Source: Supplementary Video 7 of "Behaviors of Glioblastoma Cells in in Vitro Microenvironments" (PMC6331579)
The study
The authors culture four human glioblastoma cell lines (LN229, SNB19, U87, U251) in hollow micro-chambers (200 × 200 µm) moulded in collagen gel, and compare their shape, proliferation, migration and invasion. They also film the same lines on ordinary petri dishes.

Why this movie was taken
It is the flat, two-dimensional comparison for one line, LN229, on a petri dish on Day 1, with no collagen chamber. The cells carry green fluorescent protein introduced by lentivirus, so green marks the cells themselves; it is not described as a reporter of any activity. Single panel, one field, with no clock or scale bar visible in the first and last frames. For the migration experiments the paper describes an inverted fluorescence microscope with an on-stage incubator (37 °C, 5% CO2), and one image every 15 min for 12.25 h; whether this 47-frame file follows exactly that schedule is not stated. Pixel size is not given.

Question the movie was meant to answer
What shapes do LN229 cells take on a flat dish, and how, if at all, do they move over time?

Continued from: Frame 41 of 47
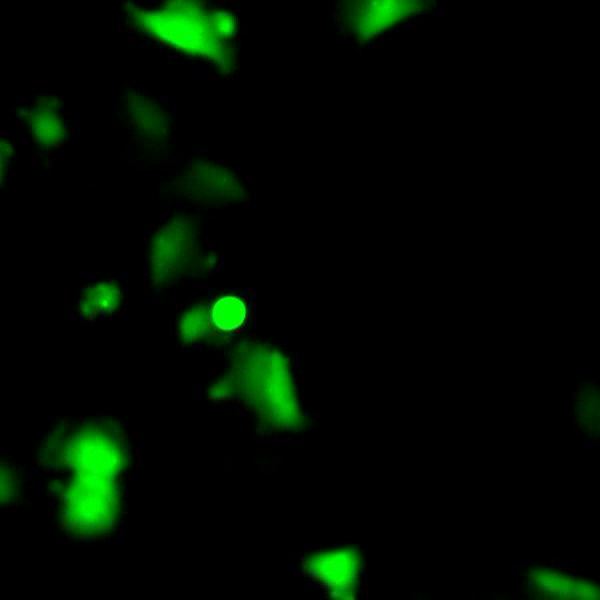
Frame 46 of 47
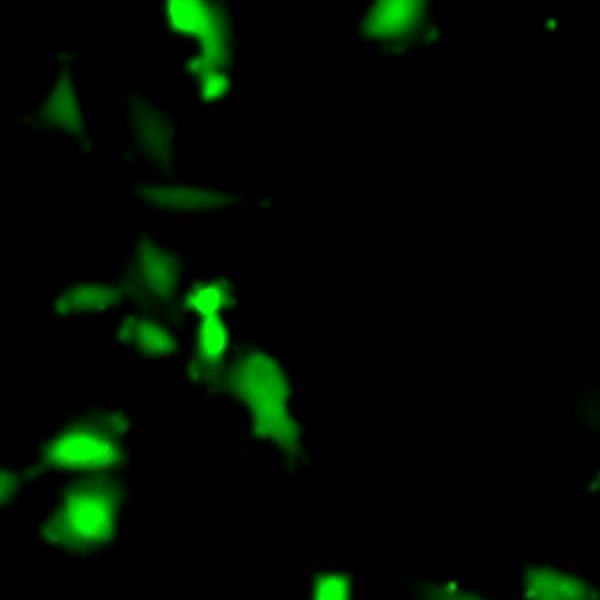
The suspected mitotic cell has divided, confirming that its smooth rounding was mitotic. The sphere elongated into a smooth capsule, as in anaphase, then by the next frame had cleaved into two bright, similar-sized daughters joined by a narrow neck. The outer daughter was knobbed, probably by cortical blebbing. They quickly drew back into one compact mass, then turned and re-extended as a dumbbell. Now ruffles at the upper end and a thin lamella at the lower end suggest opposed traction is loading the link, which has not yet parted.

The previous division's daughters have re-spread into short spindles, each with a knobbed outer end. The lower sisters stayed broadly joined at first, then opened a clear gap as the upper one flattened crosswise and reached a thin process to a cell entering the field.

The upper cell lost its taut band and sent out a long, knob-tipped arm; its round bulge was transient, which fits a bleb. The cell below the new daughters withdrew its side lobe and tapered toward a ragged end. The distant knobbly cell is crawling out of view.

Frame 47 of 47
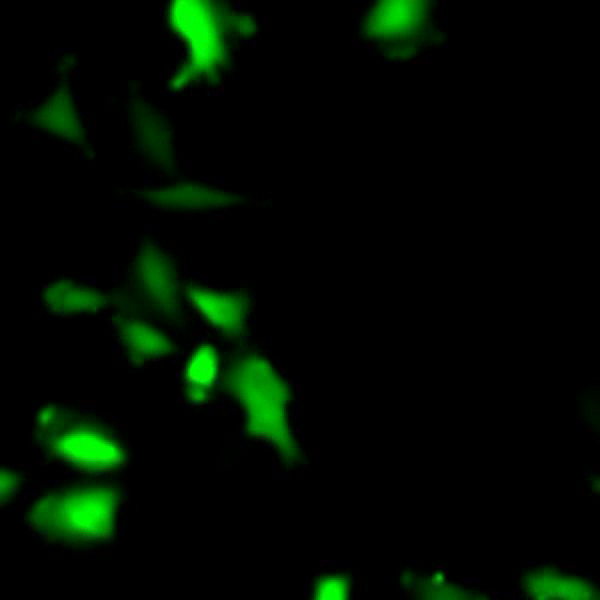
The newest sisters have parted within one frame step, the third pair here whose link gave way while they were being stretched apart. This time they did not both recoil: the upper daughter flattened into a dimmer, probably thinner triangle with a broad free edge, while the lower one lost its thin lamella and stayed bright and egg-shaped with a knob at its outer end. Sisters therefore re-adhere at different rates, perhaps because the upper one gripped first. Whether they stay apart is unknown, as the movie ends.

The previous division's daughters are still re-spreading, one widening its outer end into a lobe and the other trading its knobs for corners. The lower sisters keep their gap; the upper one dropped its thin process and moved its knob to the opposite side, while its sister pushed out a broad lobe. The upper cell exchanged its long arm for short fingers and a side knob.

Across the movie, LN229 cells on a flat dish keep no fixed shape, switching between spindles, triangles, fans and spheres. They move mostly by short steps that often change direction.

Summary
LN229 cells crawl by coupling protrusion, adhesion and contraction, probably through actin, integrins and myosin II, none labelled here. They extend lamellae, shift their bodies into them and release their tails, but often replace one front with another before travelling far. The file has no clock; if the paper's 15-min schedule applies, it spans about 11.5 h.

Four rounded cells divided: between frames 1 and 2, 2 and 3, 35 and 36 (about 8.5–8.75 h), and 42 and 43 (about 10.25–10.5 h). The first became the lower pair, which stayed in contact for most of the movie. The second pair parted by frame 8 (about 1.75 h) but re-met by frame 11 and probably merged: the fan-fronted cell that emerged held nearly as much GFP as both daughters together, and no other cell left. The last two pairs had parted by frames 41 and 47.

The fan-fronted cell crawled about two cell lengths between frames 13 and 21 (3–5 h), then crept partly back. The joint centre of the lower pair stayed within about half a cell length. The distant knobbly cell covered roughly two cell lengths by frame 41 in an uneven, curved path, then moved partly out of view. A speck in the same field stayed put from frames 2 to 22, so stage drift does not explain the early part.

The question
On a flat dish, LN229 cells take no single shape. They appear as tense triangles (frames 2 and 21), spindles with tails (frames 13 and 34), fan-fronted crawlers (frame 13), compact knobbed cells (frames 13 and 28) and smooth spheres (frames 2 and 34). Individual cells switch among these within a few frames. They do move, but unequally: the fan-fronted, dim and knobbly cells travel, while the lower pair mostly probes in place.

The movie answers the shape question clearly and the movement question only partly. It shows one sparse field without scale or confirmed timing, cells enter and leave, and some identities are uncertain, so speed and persistence cannot be generalised. It contains no collagen comparison.

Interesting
1. Smooth rounding preceded division in all four cases (frames 1–2, 2–3, 33–36 and 40–43), whereas knobbed rounding (frames 25 and 28) reversed without it. Outline may separate mitotic rounding from contractile blebbing. I am moderately sure, with few cells. Test: film a histone marker with an actin marker and score many roundings.

2. Three pairs of sisters stretched apart and lost their link four or five frames after cleaving (frames 3–8, 36–41 and 43–47), about 1–1.25 h on the paper's schedule. Traction may help part them, but the cause is a guess: in re-adhering fibroblasts tension can rupture the bridge [PMC5823655], while in epithelial cells high bridge tension can inhibit abscission [PMC9730121]. Test: label midbody and ESCRT-III, measure traction, and compare soft or weakly adhesive substrates.

3. One pair of sisters probably rejoined into a single cell after appearing to part (frames 8–13). The doubled signal is fairly sure, although brightness was partly saturated; true merging, and two nuclei, are not shown. A thin bridge too dim to see may have remained uncut. Test: film membrane and nuclear markers through re-contact.

4. The knobbly cell moved fastest while short and knobbed (about one cell length in frames 2–8) and slowly once drawn out into a bar (less than half a length in frames 25–38). Weak adhesion may permit a bleb-associated mode of movement that firmer grip stops. The displacement is fairly sure, the mechanism is not. Test: image cortical actin and adhesions at shorter intervals, then inhibit ROCK or Arp2/3 and vary adhesive coating.

